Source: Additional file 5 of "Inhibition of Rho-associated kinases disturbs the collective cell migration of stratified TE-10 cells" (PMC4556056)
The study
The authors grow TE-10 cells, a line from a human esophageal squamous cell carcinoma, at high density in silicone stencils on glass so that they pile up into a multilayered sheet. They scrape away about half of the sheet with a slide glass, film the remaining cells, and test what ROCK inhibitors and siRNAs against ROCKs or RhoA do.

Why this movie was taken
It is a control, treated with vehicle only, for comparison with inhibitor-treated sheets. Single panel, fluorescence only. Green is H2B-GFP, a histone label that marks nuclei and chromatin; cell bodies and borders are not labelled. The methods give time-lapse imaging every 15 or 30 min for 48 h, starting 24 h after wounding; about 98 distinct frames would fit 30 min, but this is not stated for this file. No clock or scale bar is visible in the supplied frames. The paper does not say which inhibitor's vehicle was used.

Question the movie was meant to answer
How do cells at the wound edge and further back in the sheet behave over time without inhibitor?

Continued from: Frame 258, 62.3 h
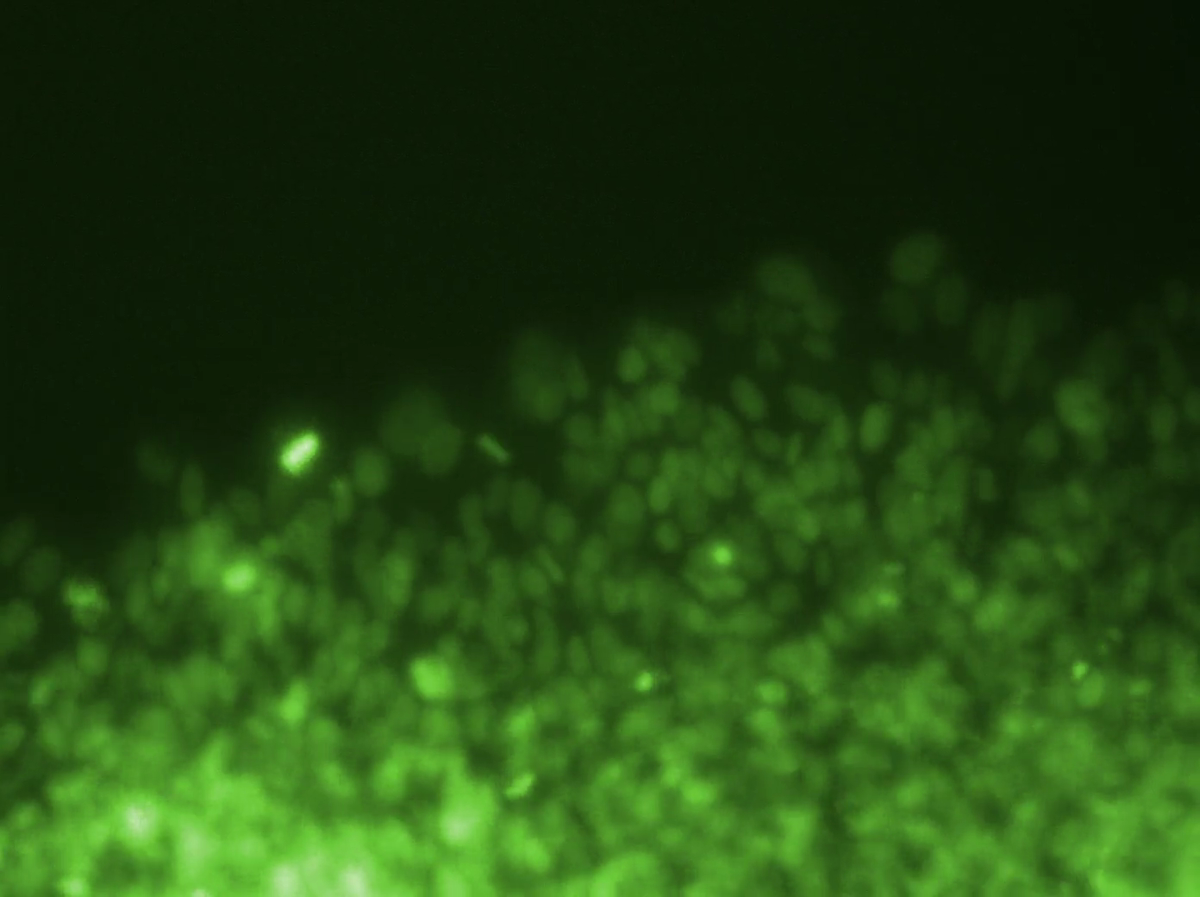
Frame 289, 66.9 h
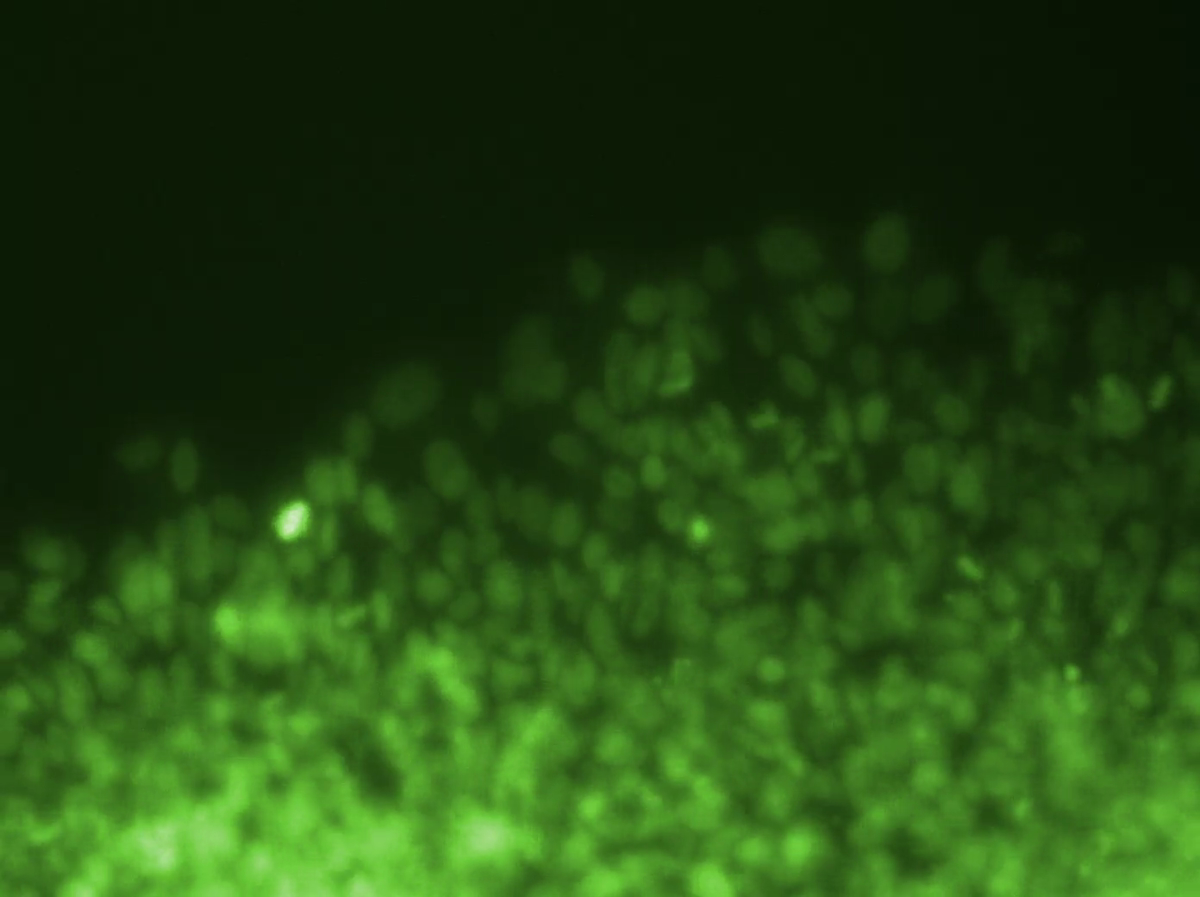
The former leader is being overtaken, and its chromatin remains condensed. By 66.9 h it has slipped back more than a nuclear diameter, with nuclei that were beside or behind it now ahead. The mass, compact since 59.6 h, turns and shortens but never separates into daughters. By contrast, the plate behind the large faint nucleus splits into two bars by 63.1 h, within an hour of forming, as expected for normal anaphase. More than seven hours without anaphase could mean arrest or death, but the phase-contrast film of this field (Additional file 4) shows a large, smooth sphere with a thin fibre still reaching outward and no obvious shrinkage or blebbing. Mitotic arrest is therefore likelier than pyknosis, as if the spindle checkpoint is holding a cell with a doubled chromosome set. Binucleate cells of other cancer lines usually do enter mitosis (PMC3208627).

The bright bodies deeper behind the leader, refractile in phase contrast, also shift back, while the large faint nucleus and lobe shoulder move outward, so this is local rearrangement rather than stage drift. Probably, a rounded, weakly attached cell is drawn inward by junctions as neighbours crawl past. The lobe's tip advances slightly, and its bright speck moves outward too, consistent with debris carried by living cells.

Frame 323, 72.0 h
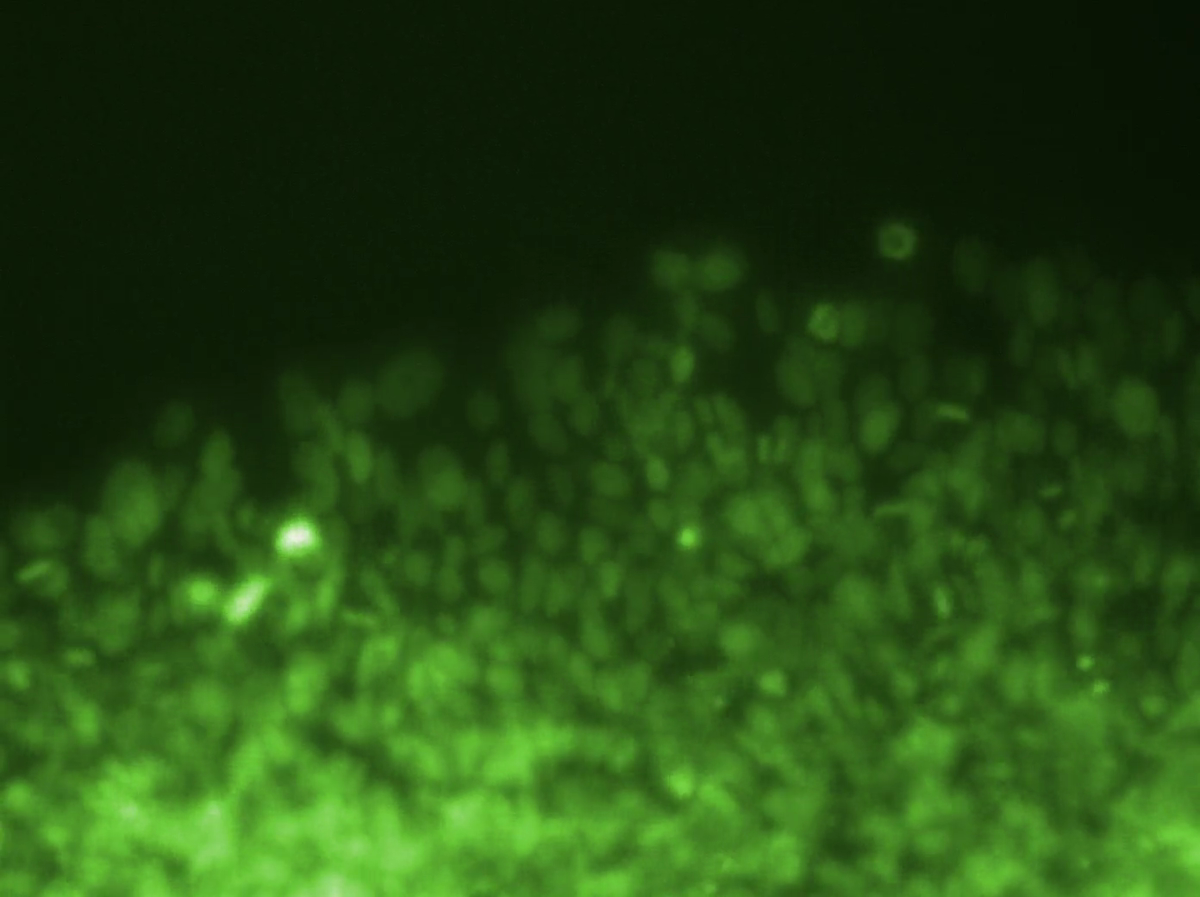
Cells at the lobe's tip enter mitosis and lose ground while the bay keeps filling. The large nucleus beside the tip's leader condenses by 70.4 h, then slips back over a nuclear diameter by 72 h. The leader edges outward with pale chromatin until about 71.6 h, then shows a chromatin ring at 72 h and retreats slightly. The phase-contrast film of this field (Additional file 4) shows both cells drawing in their outlines and rounding up, which favours prometaphase over early apoptosis. It also supports the idea that mitotic rounding weakens the grip on glass, letting junctions draw cells inward. Meanwhile a large nucleus in the bay advances over a diameter, and others follow, so the margin evens out.

The former leader's chromatin stays condensed, now over twelve hours, yet it broadens rather than shrinking and its cell remains large and round. A prolonged mitotic arrest is still the likelier reading, although the cell may be dying late. Just behind it, a bright mass compacts into a bar by 70.5 h, and a separate round body lies beside it by 72 h. Refractile beads overlie it in phase contrast, so condensed chromatin of dying cells on the sheet is more likely than a metaphase plate. No cell visibly breaks free.

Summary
TE-10 carcinoma cells close the open space as a connected, stratified front. Edge cells probably crawl on lamellipodia while junctions and ROCK-driven contractility tie them to followers; H2B-GFP shows only nuclei, but the phase-contrast film of the same field (Additional file 4) shows a thin cell layer reaching ahead of them. The front advances throughout, by roughly one to one and a half nuclear diameters every 12 h, fastest from 36 to 48 h. From 24 to 36 h the bay margin gains over a diameter while the lobe's flank holds and edge nuclei often move sideways. Afterwards the front fans out, and gains alternate between the lobe and the bay. By 72 h the bay has advanced roughly six or seven nuclear diameters and the lobe's tip three to four, so the margin is more even. The band of dim, separately resolved nuclei behind the edge widens while the brightest stacked mass stays back, consistent with cells spreading out of the pile, though focus and reporter level contribute. Cells divide throughout, including near the margin, so proliferation may supply cells. The prominent joined pair leads until about 59 h, rounds up as one cell with condensed chromatin, and is overtaken.

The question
Without inhibitor, edge cells lead slowly and unevenly, often moving sideways or slipping back, yet no cell is seen to break free for good. Cells just behind follow and can replace leaders; those deeper in the sheet rearrange locally, with little clear outward movement. The movie answers this partly. The 24.0, 36.2, 53.1 and 72.0 h frames show the collective advance and bay filling; 53.1, 62.3 and 72.0 h show leaders being overtaken. A second vehicle film (Additional file 7) also advances as a connected front with a few exposed leaders. Deep nuclei overlap too much to track, and unlabelled borders leave junctions inferred. Control sheets cannot show what ROCK contributes; that needs the inhibitor and siRNA movies.

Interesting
1. The paired leader nuclei condense into one mass at 59.6 h that never visibly divides by 72 h. In phase contrast one cell outline rounds up around it and stays large and smooth, so I favour a binucleate cell arrested in mitosis over a dying cell, at moderate confidence. Nearby plates divide within about an hour. A membrane label, a cyclin B reporter and a caspase-3 sensor would test this.

2. Some divisions look multipolar: large nuclei give way to three bodies at 44 h, Y-shaped chromatin at 53.1 h and perhaps a branched band at 38–41 h. Extra centrosomes could cause this and generate aneuploid cells. In p53-deficient tetraploid cells, inhibiting RhoA or ROCK reduces multipolar mitosis (PMC3208627), so the inhibitor sheets might show fewer. Confidence is moderate, since overlapping nuclei can mimic it. Centrin and tubulin labels with confocal imaging would test it.

3. Edge cells lose ground as their chromatin condenses and they round up, near 60 h and 70–72 h. Mitotic cells elsewhere weaken matrix adhesion and strengthen adhesion to neighbours (PMC10104879), so junctions may pull them inward and leadership pass on. Confidence is moderate for these three cells, low as a general rule: the lobe's first leader fell back from 42 h while still in interphase. Tracking many edge mitoses with paxillin and E-cadherin markers, with and without ROCK inhibition, would test it.

